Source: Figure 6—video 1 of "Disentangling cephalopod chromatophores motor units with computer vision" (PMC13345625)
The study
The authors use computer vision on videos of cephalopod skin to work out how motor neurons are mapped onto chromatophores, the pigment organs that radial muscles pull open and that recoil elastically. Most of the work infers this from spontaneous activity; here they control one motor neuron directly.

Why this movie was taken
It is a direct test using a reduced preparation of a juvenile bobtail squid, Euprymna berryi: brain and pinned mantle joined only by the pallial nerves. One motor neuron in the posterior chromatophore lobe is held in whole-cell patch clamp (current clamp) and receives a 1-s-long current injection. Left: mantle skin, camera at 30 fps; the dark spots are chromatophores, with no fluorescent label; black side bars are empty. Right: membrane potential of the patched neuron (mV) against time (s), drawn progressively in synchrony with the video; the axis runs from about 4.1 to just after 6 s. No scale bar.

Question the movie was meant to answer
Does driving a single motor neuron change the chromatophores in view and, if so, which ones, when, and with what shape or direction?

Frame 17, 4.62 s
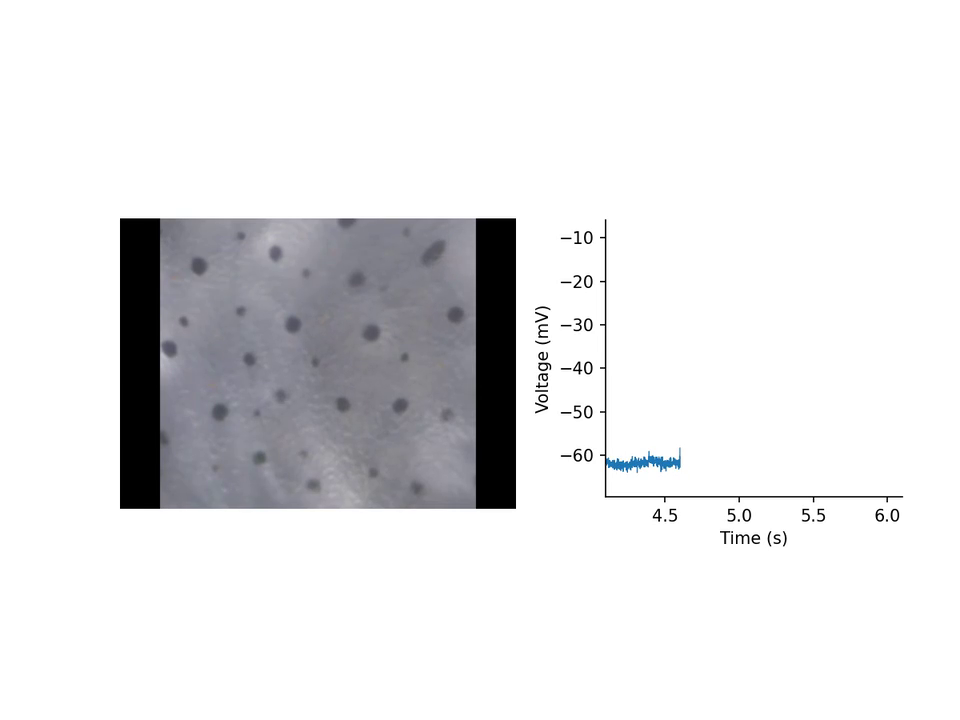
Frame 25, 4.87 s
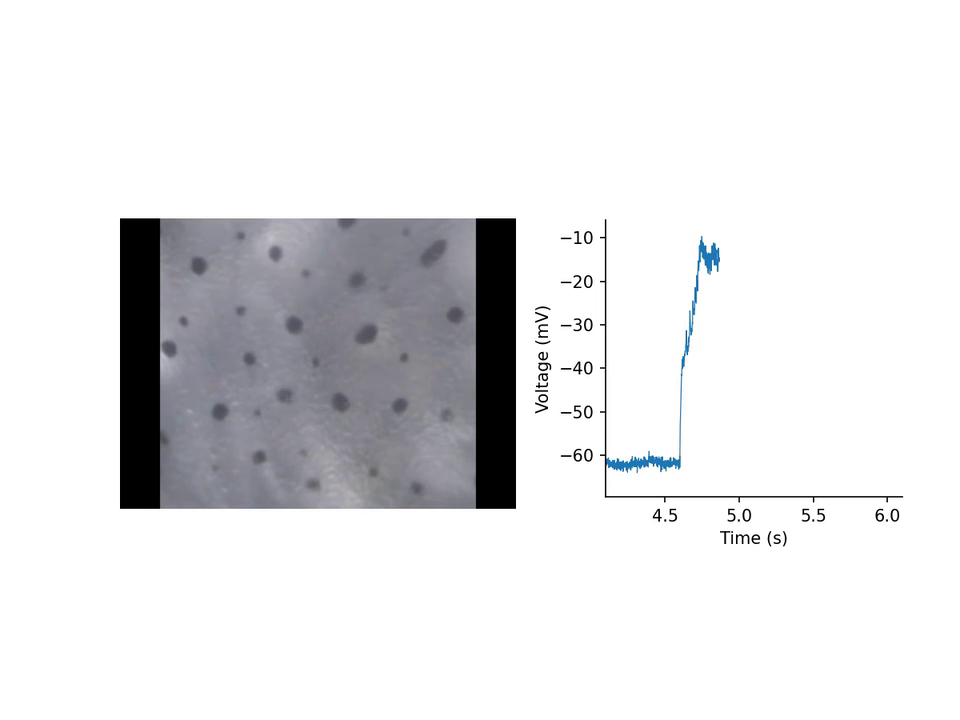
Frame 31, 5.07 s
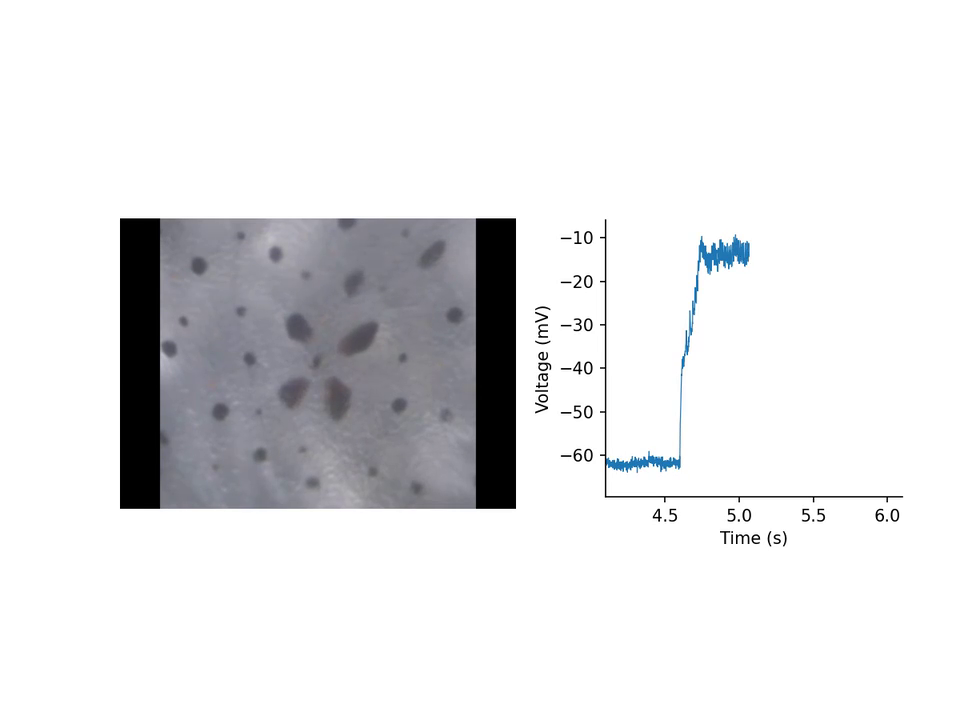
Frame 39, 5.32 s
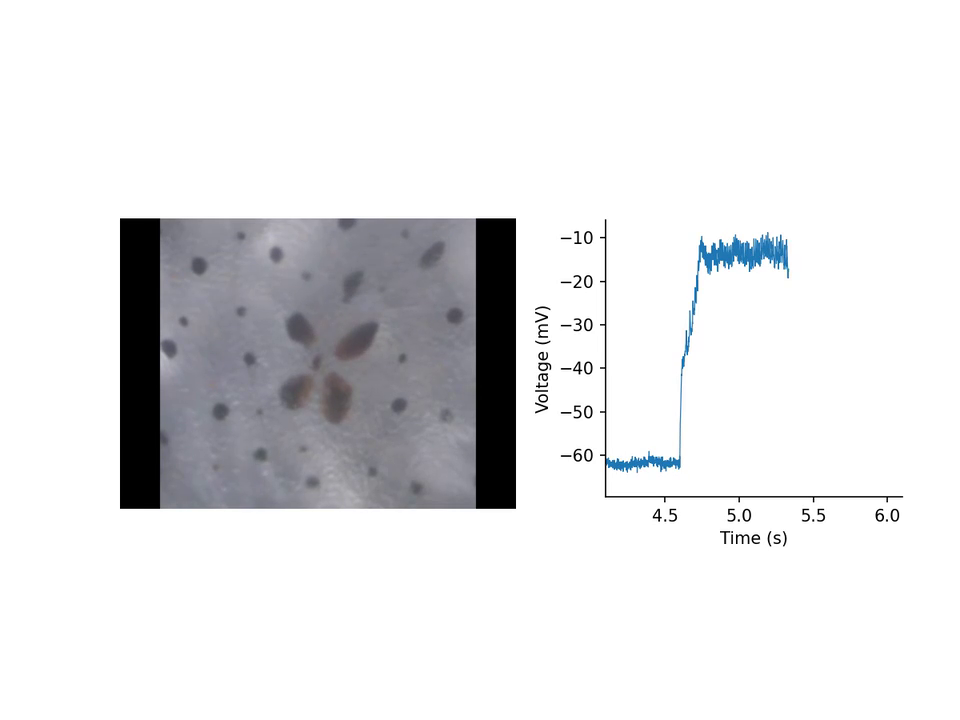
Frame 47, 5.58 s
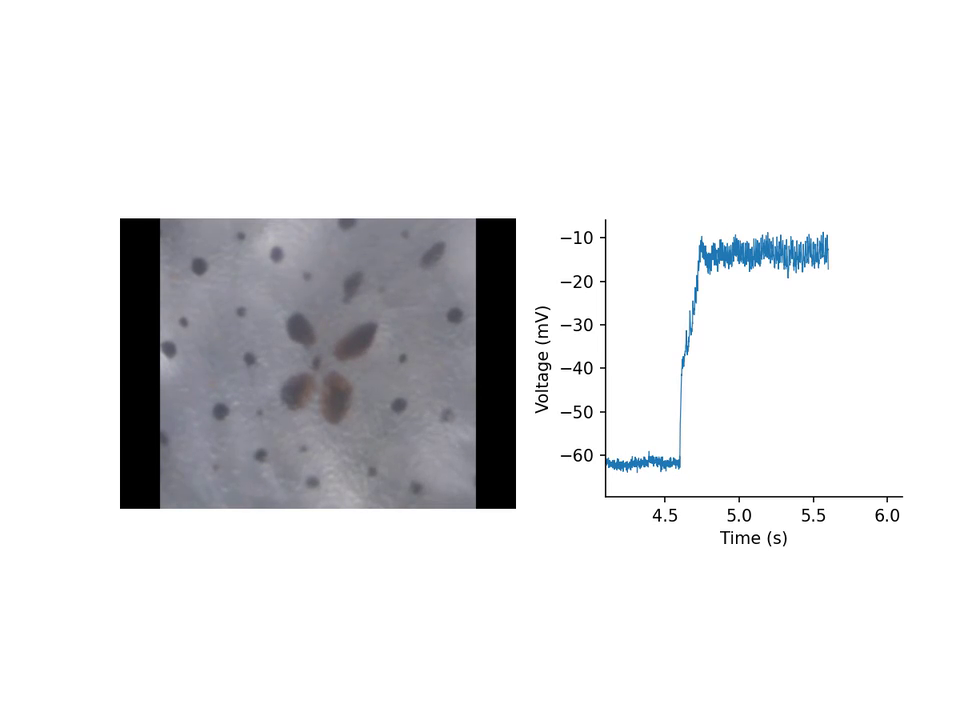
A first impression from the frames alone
The long onset delay may lie in the neuron's slow voltage ramp and not in the muscle. Seen: after a fast jump to about -40 mV the soma climbs over roughly 0.14 s to about -10 mV, and the sacs first move about 0.24 s after the step but only about 0.1 s after the ramp ends. At offset the sacs also hold for almost 0.1 s. The matching lags of about 0.1 s suggest that effective firing begins late in the ramp, so nerve and muscle delay could be similar at onset and offset. This competes with the notes' reading that repeated spikes must first build force. Known: in other neurons, inactivating A-type potassium current delays firing in this way. Inference: such a brake could make the motor neuron ignore brief inputs.

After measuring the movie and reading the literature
Squid skin delay may partly be nerve-cell delay
In the one filmed trial of one squid motor neuron, the skin spots open about a quarter of a second after the current starts; the neuron's first small spike-like event comes only after about 0.04 s and its firing appears to speed up over about 0.13 s, so some of the wait lies in the neuron, but how much lies in nerve and how much in muscle is untested.

The decisive tests (nerve recording, altered step or holding potential, channel block, skin timing in other sweeps) could not be run. What follows rests on one neuron, one filmed sweep and five sacs.

A chromatophore motor neuron is stepped with current for one second and neighbouring pigment sacs open toward a shared centre. The reader's timings hold. The soma jumps to about -38 mV at 4.60 s and climbs, accelerating, to about -10 mV by 4.745 s. All five sacs are still at 4.80 s; the three clean ones pass 5% of their response 0.24-0.25 s after the step, about 0.10 s after the ramp ends. At current-off they have lost 5% after 0.07-0.08 s. Frames resembling compression keyframes fall just before both movements and show unmoved sacs, so the holds are real.

The interpretation is partly supported. Fig 6a shows this neuron over ten sweeps. In all ten the first clear spikelet is late, about 43 ms in the filmed sweep and about 60-72 ms in the rest; in the filmed sweep intervals then shorten from about 25 to 10 ms along the ramp. So the neuron does delay and grade its output. Yet spikelets precede visible movement by almost 0.2 s. Of the reader's refutation test, "early" is met and "full rate" is not.

Trace and camera alignment is undocumented, but the onset-minus-offset difference does not depend on it: about 0.17 s at first movement, 0.2 s at half-response. Only about 0.045 s of this precedes the first spikelet. Half-response lags remain longer at onset in five of five sacs even counted from ramp end, which equal muscle delays would not predict. The authors' remark that single spikes deform the sacs only slightly also favours build-up. Against this, a simple muscle model driven abruptly from ramp end fitted best in four of four sacs, the reader's preferred case. The margin is small once nonlinear summation is allowed, so I keep a mixed origin at only 55%.

The A-type potassium current is untested. It delays first spikes in Drosophila motoneurons (PMC3022017), but other currents, electrotonic charging or access resistance could shape this ramp. That the neuron ignores brief inputs is inference.

The paper plots the ramp and spikelets but, in the passages read, does not discuss them or relate them to skin timing. What is new is modest: a known kind of firing delay, seen in one chromatophore motor neuron beside its own effectors. The deposited recordings could show whether movement follows first spike, ramp end or spike count.

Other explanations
1. Mostly neural: effective drive begins near ramp end and muscle lags are equal; about 25%. For: first-movement match in 3 of 3 clean sacs; best model fit in 4 of 4 sacs. Against: spikelets from 43 ms; unequal half-times in 5 of 5; top sac mismatch above one frame.
2. Mostly neuromuscular build-up, ramp irrelevant; about 15%. For: nonlinear muscle driven from the step fits fairly well (rmse 0.020-0.039); small single-spike effect. Against: no clear spikelet before 43 ms in 10 of 10 sweeps; worst or joint-worst nonlinear fit in 4 of 4 sacs.
3. Clock misalignment as sole cause; under 5%. It could change absolute lags but not the onset-offset difference. If relaxation cannot precede current-off, a shift in the shortening direction is at most about 0.08 s, leaving onset at least 0.16 s after the step.
4. Mechanism of the ramp: untested. An inactivating potassium current (A-type or similar) is one candidate; slow inward current, electrotonic charging or access resistance are not excluded. Injected current is not shown. A first spikelet no earlier in the nine other sweeps speaks weakly against a strongly accumulating, slowly recovering current (sweep order assumed).

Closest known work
PMC3022017 (opened, passages), nearest: Drosophila neurons and motoneurons on current steps show a delayed first spike that Shal/Kv4 block nearly abolishes. Same: delayed first spike on a step. Left as new here: the delay in one cephalopod chromatophore motor neuron, set against the timing of its own effectors; no mechanism.
PMC3069962 (opened, passages): squid chromatophore nerve stimulation gives twitches that sum with frequency; spontaneous mini-expansions usually complete in one 33-ms frame. Supports a summation rival; no single-neuron recording.
PMC8250766 (opened, passages): startle response in intact squid, about 50 ms latency for both expansion and retraction. Different species, whole circuit.
PMC12303566 (opened, passages): CHROMAS method; no firing-latency result found.
PMC4557103 (abstract opening only): delayed-onset firing class in mouse motoneurons.
Not accessible: Miyan 1995 (Octopus chromatophore-lobe recordings), Florey & Kriebel 1969, Dubas 1986; any may already report the delay.

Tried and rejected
Plateau rate from the movie trace by spectrum failed. Pooled models of four drives were repeated per sac with plateau rates of 50-110 Hz: ramp end fitted best in 4 of 4, which goes against the mixed reading, with small margins when nonlinear. Frozen frames as cause of the holds: rejected. A fixed-mask onset measure gave frames 24-25 on and 49-50 off in the main sacs. Top-sac area trace discarded as noisy (SD 11%; dark mass used); small fifth sac unusable for the 5% offset.

